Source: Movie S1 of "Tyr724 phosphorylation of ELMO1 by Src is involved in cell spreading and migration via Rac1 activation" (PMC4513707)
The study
The authors ask whether Src-family kinases phosphorylate ELMO1, a partner of Dock180 in activating the small GTPase Rac1, and test what one ELMO1 tyrosine (Y724) does in the behaviour of cultured mouse NIH3T3 fibroblasts on extracellular matrix.

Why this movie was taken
It is the control of a three-movie set; the other two show cells that also express wild-type ELMO1 or its Y724F mutant. The cells here stably express extrinsic Flag-Dock180 and carry the control (empty) vector, without added ELMO1. They were trypsinized, kept in suspension in complete medium for 30 min, then seeded on a glass-based dish coated with 10 µg/ml fibronectin. Filming began immediately after re-plating. Single panel, differential interference contrast (DIC) on an inverted microscope; no fluorescent marker. One image per minute for 1 h; the printed clock (read as h:min) runs from 00:00 to 01:00. No scale is given.

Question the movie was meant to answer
How do the shape, area and edges of control cells behave during the first hour after plating on fibronectin, as a baseline for the ELMO1-expressing cells?

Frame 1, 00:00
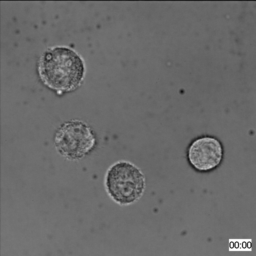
These fibroblasts have lost their old adhesions to trypsin and suspension and must now rebuild them on fibronectin. In fibroblasts generally, integrins, chiefly α5β1, bind fibronectin and signal through FAK and Src-family kinases. Rac1 then drives Arp2/3-dependent actin branching, which pushes out thin lamellipodia, while myosin II and cortical tension pull the cell back toward a sphere. Dock180 is an exchange factor that loads Rac1 with GTP, and ELMO1 binds Dock180 and promotes this activity. These cells carry extra Dock180 but no added ELMO1, so they show how far and how steadily the edge advances before ELMO1, or its Y724F form, is supplied.

At the start, all four cells are still round and compact, with no broad lamella and no front or rear, as expected when cortical tension dominates. They are not equally far along, though. The middle-left cell has a ragged margin with faint, hair-like projections, probably filopodia making first contact with the matrix. The rightmost cell is smooth and sharply rimmed, so it is probably the least attached, although a higher focal position could add to that look. The uppermost cell carries a small round knob at its margin, either a bleb or attached debris. DIC cannot show Rac1 activity itself, only the edge behaviour it helps produce.

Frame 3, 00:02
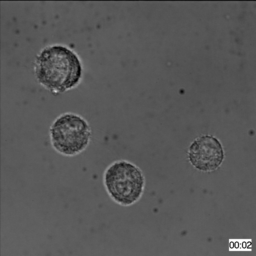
The cells are still settling and making first contact, and none has begun sustained spreading: all four remain rounded, with little change in projected area. The middle-left cell shifts toward the uppermost cell by about a sixth of its own diameter, while the rightmost cell barely moves. With no leading lamella and different displacements among the cells, this is probably drifting or rolling on weak early adhesions rather than crawling.

The rightmost cell loses its sharp rim and shows a finely ragged edge, while the middle-left cell loses its ragged edge and becomes smooth. Cells sinking through the focal plane, or a small focus shift, would explain both, so my earlier ranking of attachment and reading of filopodia from edge texture were unsafe.

The uppermost cell develops a crescent-shaped band inside its right margin, perhaps from redistributed cytoplasm or tilting. Its knob travels with it, so it is attached to the cell.

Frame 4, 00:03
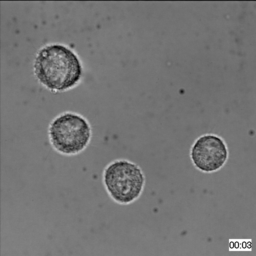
The cells remain in the contact phase, with cortical tension still holding them nearly round. None has extended a lamella or clearly gained area in this minute, so sustained Rac1-driven edge advance is not yet visible.

Their hold on fibronectin probably differs. The middle-left cell, which had been drifting, now stays almost in place, consistent with early integrin bonds beginning to hold it. The rightmost cell slips sideways by less than a tenth of its diameter without changing shape, as a loosely held cell would. Its rim turns smooth again, which supports focal height rather than filopodia as the cause of its edge texture.

The uppermost cell keeps its crescent and now shows an oval central region, perhaps the nucleus and surrounding organelles, set off from peripheral cytoplasm. Its right margin becomes slightly angular, and a blurred patch just outside that margin, barely visible at 00:02, becomes clearer. This is probably a first local protrusion lying outside the focal plane, close to the glass, rather than mere tilting. Its knob looks smaller, through partial bleb retraction or a focus change.

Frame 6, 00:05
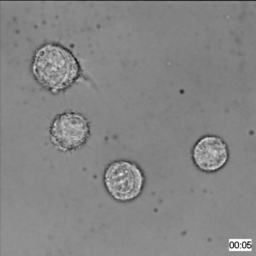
The uppermost cell is now openly probing the fibronectin on one side, the first clear break in its symmetry. From the angular right margin, where a blurred patch lay at 00:03 and a faint streak at 00:04, it now extends a tapered projection with fine strands, about half a cell diameter long. The cell body has shifted away far too little for this to be only a trailing tether. It is probably an actin-based protrusion, with filopodia and perhaps a thin sheet. Part of its apparent growth is focus, which brings it into clearer view.

The middle-left cell bears fine radial projections around most of its margin, probably filopodia sampling the matrix before a lamella forms. A focus change inverts the cells' contrast and makes these easier to see, so they need not be new; still, they support my original filopodia reading.

The lower cell rounds slightly, and the rightmost stays round with few projections. No cell has clearly gained body area, so contact begins locally and at different times before broad spreading.

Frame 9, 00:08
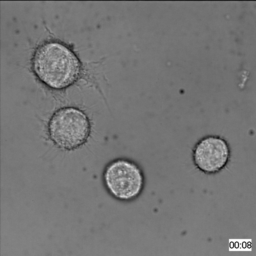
The uppermost cell moves from probing on one side to gripping the fibronectin in several directions. Its single projection becomes a fan of branching strands, the longest now slightly over a cell diameter, and other fine strands leave its top and its side facing the middle-left cell. These are probably filopodia and thin actin-rich protrusions, their integrin contacts perhaps favouring further local Rac1-driven actin growth. A focus shift toward the glass at 00:07 exposes some of them, but strands at the top and underside become more evident from 00:07 to 00:08 at similar focus, so outgrowth is likely.

The middle-left cell keeps its radial projections through that shift, strengthening the filopodia reading. The rightmost cell now shows short ones too, while the lower cell stays smooth and is probably least engaged. The uppermost cell's knob disappears at 00:07, by retraction or loss of focus.

The cell bodies still stay compact and domed without clear widening: anchoring is outpacing flattening, so cortical tension probably still holds their shape.

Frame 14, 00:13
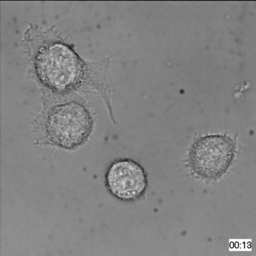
The fibroblasts now turn their first anchors into real spreading, in different styles. In the uppermost cell, a thin sheet fills the fan between its strands, ending in a taut, slightly concave edge between two anchored points. This fits branched actin, probably Rac1-driven, advancing between adhesions while contractility pulls the edge straight. The long strand thickens from about 00:11, probably by actin bundling under load. A second, ragged protrusion grows from the opposite upper side from about 00:10, so this cell now extends two ways.

The middle-left cell spreads a frayed skirt, mainly on its side away from the other cells, and its body edge softens as it flattens.

The rightmost cell, slow to engage, widens by roughly a third, mostly after 00:10, becoming angular with short spikes around its margin. It spreads on many sides rather than by one long fan, so late engagement did not mean slow spreading. The lower cell stays round and domed, with cortical tension probably still dominant.

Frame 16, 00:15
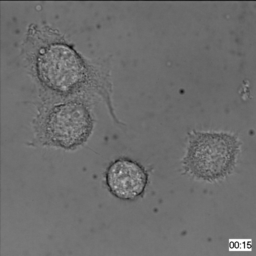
The rightmost fibroblast flattens fastest, so cortical tension is probably giving way to edge extension around most of its margin. Its dark, domed rim gives way to a broad granular skirt, and its body widens by roughly another tenth into a squarish outline with short spikes all round. This fits filopodia laying down contacts that branched actin, probably Rac1-driven, then fills between.

The uppermost cell remodels its fan rather than simply enlarging it. The long strand lengthens and its tip bends aside, probably finding new fibronectin contacts, while the upper anchor and taut edge fade, through local release or a slight focus change. On its opposite side, the ragged protrusion fills in toward a more continuous sheet.

The middle-left cell draws out a pointed corner from its skirt and a hair-thin strand toward the lower cell. The lower cell, though no wider, now bears a few short projections, most clearly at 00:15, so it is probably starting to probe while its cortex still holds it round.

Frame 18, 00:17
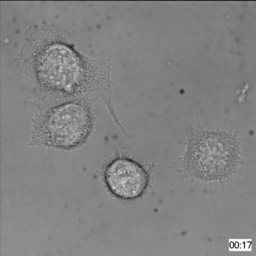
The fibroblasts are consolidating their hold on fibronectin, turning exploratory spikes into anchored sheets. In the uppermost cell, the long strand straightens and its bent tip is replaced by fine filaments pointing toward the lower cell. Filopodia have probably found new contacts there and come under tension. The fan's upper corner and concave edge are clear again, so their earlier fading was probably a focus effect, not release. On the opposite side, the ragged protrusion becomes a broader, more continuous sheet, consistent with branched actin filling between contacts.

The rightmost cell barely widens but looks thinner: its granular center spreads out, its border softens and long radial filaments appear around it. Focus nearer the glass may reveal some of these. The middle-left cell loses its hair-thin strand toward the lower cell but shows fine projections along its underside.

The lower cell grows tufts of short projections on several sides and widens slightly, yet keeps its dark, domed rim, so probing has begun before its cortex yields.

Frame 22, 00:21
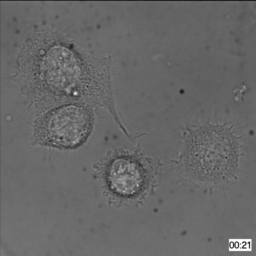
The lower fibroblast, the last to engage, now begins to spread. Its scattered tufts multiply from 00:18 and by 00:21 join into a frilled fringe around nearly the whole margin. The dark rim softens but the body inside is no wider, so the edge is advancing, probably by branched actin between new contacts, before the cortex gives way.

The rightmost cell keeps flattening, its outline rounder and roughly a fifth taller, its center now almost as thin-looking as its rim, although focus nearer the glass may add to this.

The uppermost cell's left sheet fills out around that flank, and a bright vesicle-like body, soon joined by a second, becomes distinct at its lower margin from 00:19. Its long strand stays taut, but by 00:20 the tip filament bends sharply away from the lower cell, so the contacts I inferred there were short-lived or never firm. Contact with the lower cell's growing fringe is not visible, so renewed searching is the simpler guess.

The middle-left cell gathers its frayed skirt into a smoother, tapered wedge, probably contractility tightening the edge between anchors.

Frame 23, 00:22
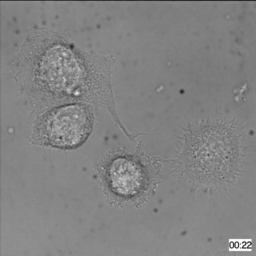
The lower fibroblast is converting its fringe of separate spikes into a more continuous, finely ruffled sheet, as expected if branched actin, probably Rac1-driven, fills between young contacts. The fringe reaches no farther overall, and the domed body keeps its dark rim and width, so this minute brings infilling rather than flattening.

Its projections are also nearing its neighbours: a pointed tuft extends slightly toward the tip of the uppermost cell's long strand, and its right fringe nearly meets a fine filament from the rightmost cell. Neither gap is clearly bridged, so cell-cell contact remains unproven.

The uppermost cell keeps its strand taut, while the side filament's base broadens into a small web, probably a filopodium beginning to fill with membrane and branched actin. The rightmost cell shows more and longer radial filaments without a clearly wider body; a slight focus change may expose some of them. The middle-left cell holds its wedge almost unchanged, so its spreading has paused for now.

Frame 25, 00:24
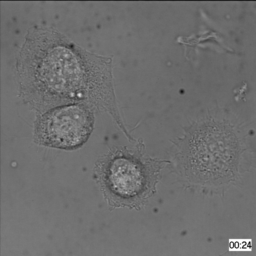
The lower fibroblast changes from a frilled fringe to anchored points with sheet between them. By 00:24 its underside edge runs in shallow curves between small spikes, and its right fringe draws into a triangular sheet tapering to a filament that ends near the rightmost cell's margin. This fits branched actin, probably Rac1-driven, filling between adhesions while contractility tightens the edge. I had assigned that filament to the rightmost cell, but its continuity with this sheet makes the lower cell the likelier owner. The domed body is still no wider.

The uppermost cell's side filament swings away from the lower cell and loses its small web, so the infilling I inferred there did not last. Its fan corner sharpens, and its left margin draws in slightly to a smoother edge, suggesting tension. The middle-left cell's wedge also becomes slightly blunter.

The rightmost cell shows fewer radial filaments and a clearer sheet edge underneath, through infilling between filopodia or a focus change.

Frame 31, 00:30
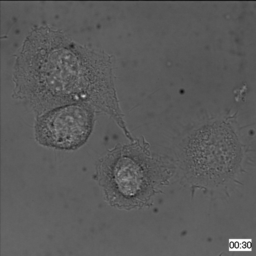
The lower fibroblast passes from sending out a fringe to true flattening, so cortical tension is probably giving way at last. Its triangular sheet keeps the long filament until about 00:27, then loses it as the sheet broadens from 00:28 into a granular lamella toward the rightmost cell. Meanwhile the dark rim fades and the domed center narrows to an oval, as if cytoplasm were moving outward around the nucleus. Its upper sheet also advances to the nearly stationary tip of the uppermost cell's strand. By 00:29–00:30 the two appear to touch, though DIC cannot distinguish adhesion from overlap.

The uppermost cell resumes a modest, fluctuating advance on its far flank, where the smooth left edge becomes ragged. A slender process enters from the edge of the field near that flank from 00:28, probably from another cell outside view. The uppermost cell's side filament lengthens and thins while its base shifts back along the strand, so it is still remodelling rather than filling in.

The rightmost cell changes little in body width but gains stout, bent spikes at its margin, either filopodia or folded edge. The middle-left cell remains domed and almost unchanged, so spreading is still unsynchronized.

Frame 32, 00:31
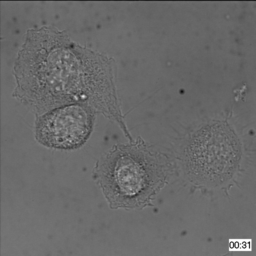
The lower fibroblast is consolidating its newly flattened lamella. Its frilled margin draws into straighter runs between corners, most clearly along the lower left and lower right, while the reach of the sheet changes little. This fits contractility tightening the edge between new adhesions. The looped folds on its upper edge collapse within the minute into a small tuft, so they were probably ruffles, lifted membrane that had not anchored. The central oval broadens slightly and its dark border weakens, consistent with continued flattening, although a small focus shift may contribute.

The uppermost cell's strand still ends at this edge, but neither side visibly pulls the other, so adhesion remains unproven. Its fan corner becomes blunter, while its side filament persists.

The rightmost cell replaces its bent spikes with shorter stubs at similar body width. Such rapid turnover favours folded edge over firmly anchored filopodia. The middle-left cell stays domed, its spreading still paused.

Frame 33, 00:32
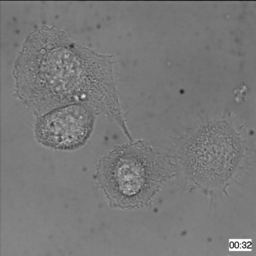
The lower fibroblast returns from a taut, cornered edge to a rounder, evenly ruffled one, so the tightening I called consolidation was brief. Its upper-left notch fills into a continuous arc and its lower-right corner draws back slightly, while the sheet facing the rightmost cell becomes more pointed. This fits renewed branched-actin growth between adhesions, probably Rac1-driven, alternating with local contraction. Total reach changes little, so the edge is being redistributed more than expanded.

The uppermost cell rounds off its square far corner as its top edge bulges slightly, and its fan corner sharpens again above a concave edge, suggesting persistent tension there. Its strand tip stays at the lower cell's margin, unmoved by that cell's remodelling, so it is probably anchored to fibronectin, though a cell-cell bond remains possible.

The rightmost cell keeps a spike at its lower right that lengthens and tapers, favouring an anchored filopodium at that site over a passing fold. The middle-left cell remains domed, with only fine filaments toward the lower cell.

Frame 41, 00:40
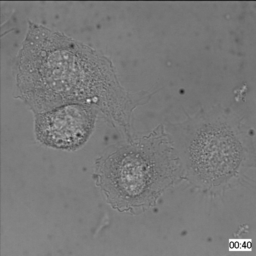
The uppermost fibroblast elongates along one axis while its far end ruffles and probably takes up fluid. Curved ruffles converge at its far corner at 00:33–00:34 and crumple into a compact bright fold by 00:36. One small vesicle appears beneath it at 00:37, and three lie there by 00:39 as the fold disappears, leaving a sharp point. They are probably macropinosomes, which elsewhere arise when Rac1-dependent ruffles close (PMC4689489). DIC alone does not prove uptake.

At the opposite end, the long strand thins from about 00:35 as its base widens; by 00:39 sheet occupies most of it and the concave edge bulges outward. Branched actin has probably filled in along the anchored strand. Two larger, older bright vesicles drift toward this fan, perhaps with cytoplasm. The strand tip stays put while the lower cell's edge remodels around it, supporting anchorage to fibronectin.

The lower cell's sheet reaches the rightmost cell: their undersides line up from about 00:34, and by 00:38–00:39 one taut arc spans them, then shrinks to a point at 00:40. Contact or overlap under tension is likely. The lower cell also pushes a ruffled lobe beside the strand tip after 00:37, while its central oval widens. The rightmost cell loses its stout spikes, leaving a granular center within a thin lamella. The middle-left cell stays domed.

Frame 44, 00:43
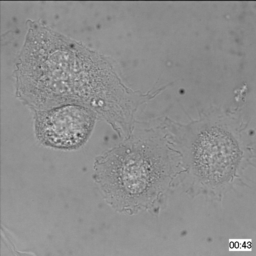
The uppermost fibroblast is building a broader front from its anchored projections. The sheet fills the angle between the long strand and the side filament, whose apparent origin moves outward along the new margin as paired filaments reach farther from the cell. Branched actin, probably Rac1-driven, is likely using these filaments as scaffolds. A shallow concavity returns beside them, so tension at this edge is intermittent rather than ended. The fan's opposite edge thickens into a fold from 00:42, and the two older vesicles drift farther toward the fan, consistent with cytoplasm following the front. At the rear, the small vesicles beneath the former ruffle increase to about five and move inward, as maturing macropinosomes would. The rear point becomes slightly blunter.

The lower cell pushes a ragged edge back against the rightmost cell, so the contact or overlap made before 00:40 is renewed rather than new; its central border softens further, as expected with flattening. The rightmost cell's granular center narrows by about a tenth while its thin periphery persists, suggesting inward organelle movement rather than whole-cell retraction, though focus may sharpen that boundary. The middle-left cell remains domed.

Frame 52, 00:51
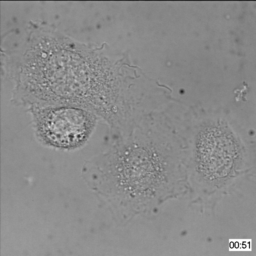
The uppermost fibroblast now turns its filament-led front into one broad lamella. The paired filaments merge into a single stiff strand at 00:44–00:45, concave sheet edges sweep out along both sides of it by 00:46, and the strand shortens to a bent fold by 00:47–00:48. By 00:50–00:51 thin sheet occupies most of the space they had spanned, supporting their scaffold role. Branched actin, probably Rac1-driven, fills in along the strand, while curved folds at the new edge suggest ruffles lifting where adhesion is weak. Its rear point softens and the small vesicles there gather near the nucleus, so the elongation I described at 00:40 is giving way to multidirectional spreading. Beyond that rear corner, folds appear repeatedly at the edge of the field from 00:45, probably the margin of a neighbouring cell.

The lower cell spreads leftward and downward, mainly after 00:47, while its center widens and vesicles form a ring around the probable nucleus, as expected when the dome flattens. Its margin with the uppermost cell is now hard to resolve, so overlap is likely.

The rightmost cell's granular center becomes a taller, narrower oval without clear gain in reach. The middle-left cell stays domed, but its dark rim loosens into a granular, finely fringed border from about 00:47, perhaps the first yielding of its cortex, although focus may contribute.

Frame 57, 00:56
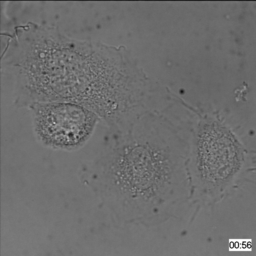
The fibroblasts are now mostly flattened, and edge activity moves between sites. In the uppermost cell, the folds nearest its body flatten by 00:53, but those farther out persist and lengthen into a nearly straight fold that reaches the top of the rightmost cell by 00:53–00:55. This fold continues the uppermost cell's advancing margin, so its lamella has probably extended past the lower cell's upper sheet to meet the rightmost cell, with ruffles lifting at the meeting edge. From 00:54, looping folds arise beyond its far upper corner and branch by 00:56. Because another cell's processes have already lain at that edge of the field, the loops may be ruffles of either cell or of both where they meet.

The lower cell reaches farther downward, where a transient fold lifts at 00:54–00:55, and its probable nucleus becomes clearly outlined within the vesicle ring.

The rightmost cell becomes more angular, with spikes on its outer side and short dark folds facing the lower cell, suggesting tension between contacts rather than general expansion. The middle-left cell's granular border broadens as its rim weakens, supporting slow cortical yielding, but its outline barely grows.

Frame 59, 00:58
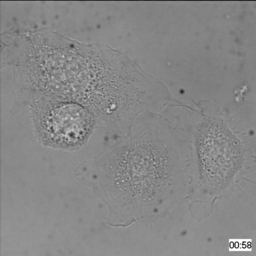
The fibroblasts keep remodelling their edges even when well flattened, and the middle-left cell is finally joining them. Its domed center becomes more distinct inside a wider granular apron, notably on the side facing the uppermost cell, where the sharp boundary between the two blurs by 00:57. Its outline turns slightly polygonal. This fits peripheral cytoplasm thinning around a still-thick center as the cortex yields, with overlap likely, although a focus change exaggerates the contrast.

The uppermost cell's broad front now shows as one long, smooth margin running to the straight fold beside the rightmost cell, which supports that fold being part of this front. Its far-corner folds subside into sheet by 00:58, as ruffles do when they settle, but whether the uppermost cell or its neighbour at the edge of the field made them is unresolved.

The lower cell raises a fold along its lower edge at 00:57 that sharpens by 00:58, probably Rac1-driven ruffling where adhesion is weak. The rightmost cell loses its folds facing that neighbour, and a thin rounded lobe appears beneath it, suggesting that protrusion has moved rather than stopped.

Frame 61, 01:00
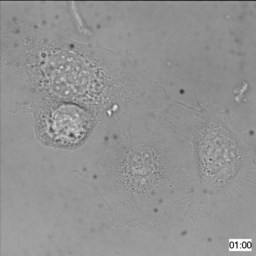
The fibroblasts end the hour with thin, spread peripheries while their margins keep turning over. In the lower cell, the fold at the lower edge lies down by 00:59, and a faint scalloped sheet then extends farther along that side. The ruffle probably settled as branched actin, likely Rac1-driven, renewed protrusion nearby. Its granules draw closer around the nucleus, perhaps by inward organelle transport.

The uppermost and rightmost cells now reveal oval, spotted nuclei, as expected when the overlying cytoplasm thins; the spots may be nucleoli or chromocenters. A focus change probably contributes, because both clear together, and it may also explain the fading of the uppermost cell's front. The fold on the rightmost cell's lower lobe subsides, leaving faint sheet and radial filaments.

The middle-left cell smooths its underside but stays domed within its apron. Thus Dock180 cells without added ELMO1 can spread widely within an hour, but unevenly. A process or debris, entering from above at 00:59, remains unidentified.

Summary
Trypsinized fibroblasts rebuild their grip on fibronectin. Integrin contacts probably promote Rac1-driven branched actin at the edge, while cortical tension and myosin oppose flattening. DIC shows the edges and shape, not these molecules.

All four cells began round (00:00–00:03). The uppermost cell showed a first blurred protrusion at 00:02–00:03, broke symmetry clearly by 00:05, built a fan of filopodia-like strands by 00:08, and filled it with sheet by 00:13. The rightmost cell started later but flattened around most of its margin by 00:15–00:24. The lower cell stayed domed until about 00:18, grew a fringe by 00:21, and flattened from about 00:28. By 00:40 its outline had grown nearly fourfold in area. The middle-left cell formed a skirt and wedge by 00:21, then paused; only its border thinned into an apron after 00:47.

The edges never settled: ruffles rose and subsided, and corners tightened and relaxed. One ruffle of the uppermost cell folded up at 00:35–00:38 and left small vesicles, probably macropinosomes. The lower and rightmost cells met or overlapped from about 00:34, and the uppermost cell's front probably reached the rightmost by 00:53–00:55. At 01:00 three cells were broadly flattened with overlapping margins, and one remained domed.

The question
Partly answered. These control cells go from round (00:00) through spiky, frilled edges (00:13, 00:24) to broad thin lamellae (00:40, 01:00). Extrinsic Dock180 without added ELMO1 is therefore compatible with extensive spreading, though the movie cannot show that Dock180 causes it. Onset and extent vary greatly: three cells gain several-fold in area, while the middle-left cell gains somewhat less than twofold. Edges keep ruffling and remodelling through 01:00.

The baseline is qualitative: four cells, no scale, focus shifts, and overlapping margins late on prevent firm area measurements. It cannot show what ELMO1, Src or Y724 does without the companion movies. Endogenous ELMO proteins may contribute, since DOCK1 (Dock180) and DOCK2 are described as requiring ELMO for function (PMC7351999).

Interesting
1. The uppermost cell spreads from one side first, whereas the rightmost and lower cells spread more evenly all round. Other cultures also split into isotropic and anisotropic spreaders (PMC6310885). Cells may differ in adhesion or signalling state, perhaps through cell cycle or recovery from trypsin. The difference is clear, its cause unknown. Test by tracking many isolated cells with a Rac1 biosensor and a cell-cycle reporter.

2. The middle-left cell stays domed beside the uppermost cell, with a sharp border between them until late. The neighbour may occupy its matrix or inhibit its edge, or the cell may simply be slow. Confidence is low, from one pair. Test by comparing isolated and paired cells on fibronectin micropatterns, with membrane labels to resolve overlap.

3. The uppermost cell carries two kinds of bright vesicle. Small ones appear under a folding ruffle at its far corner (one at 00:37, three by 00:39, about five by 00:43) and move inward, as macropinosomes would. A larger pair, distinct from about 00:21 without any visible ruffle, travels toward the broad front by about four-fifths of an original cell diameter between 00:24 and 01:00, fading from view around 00:47–00:52, probably with focus. The pair could be vesicles carried by cytoplasm or microtubules, or particles on the surface. The movements are clear, the identities uncertain. Test with fluorescent dextran, a membrane dye and nocodazole.

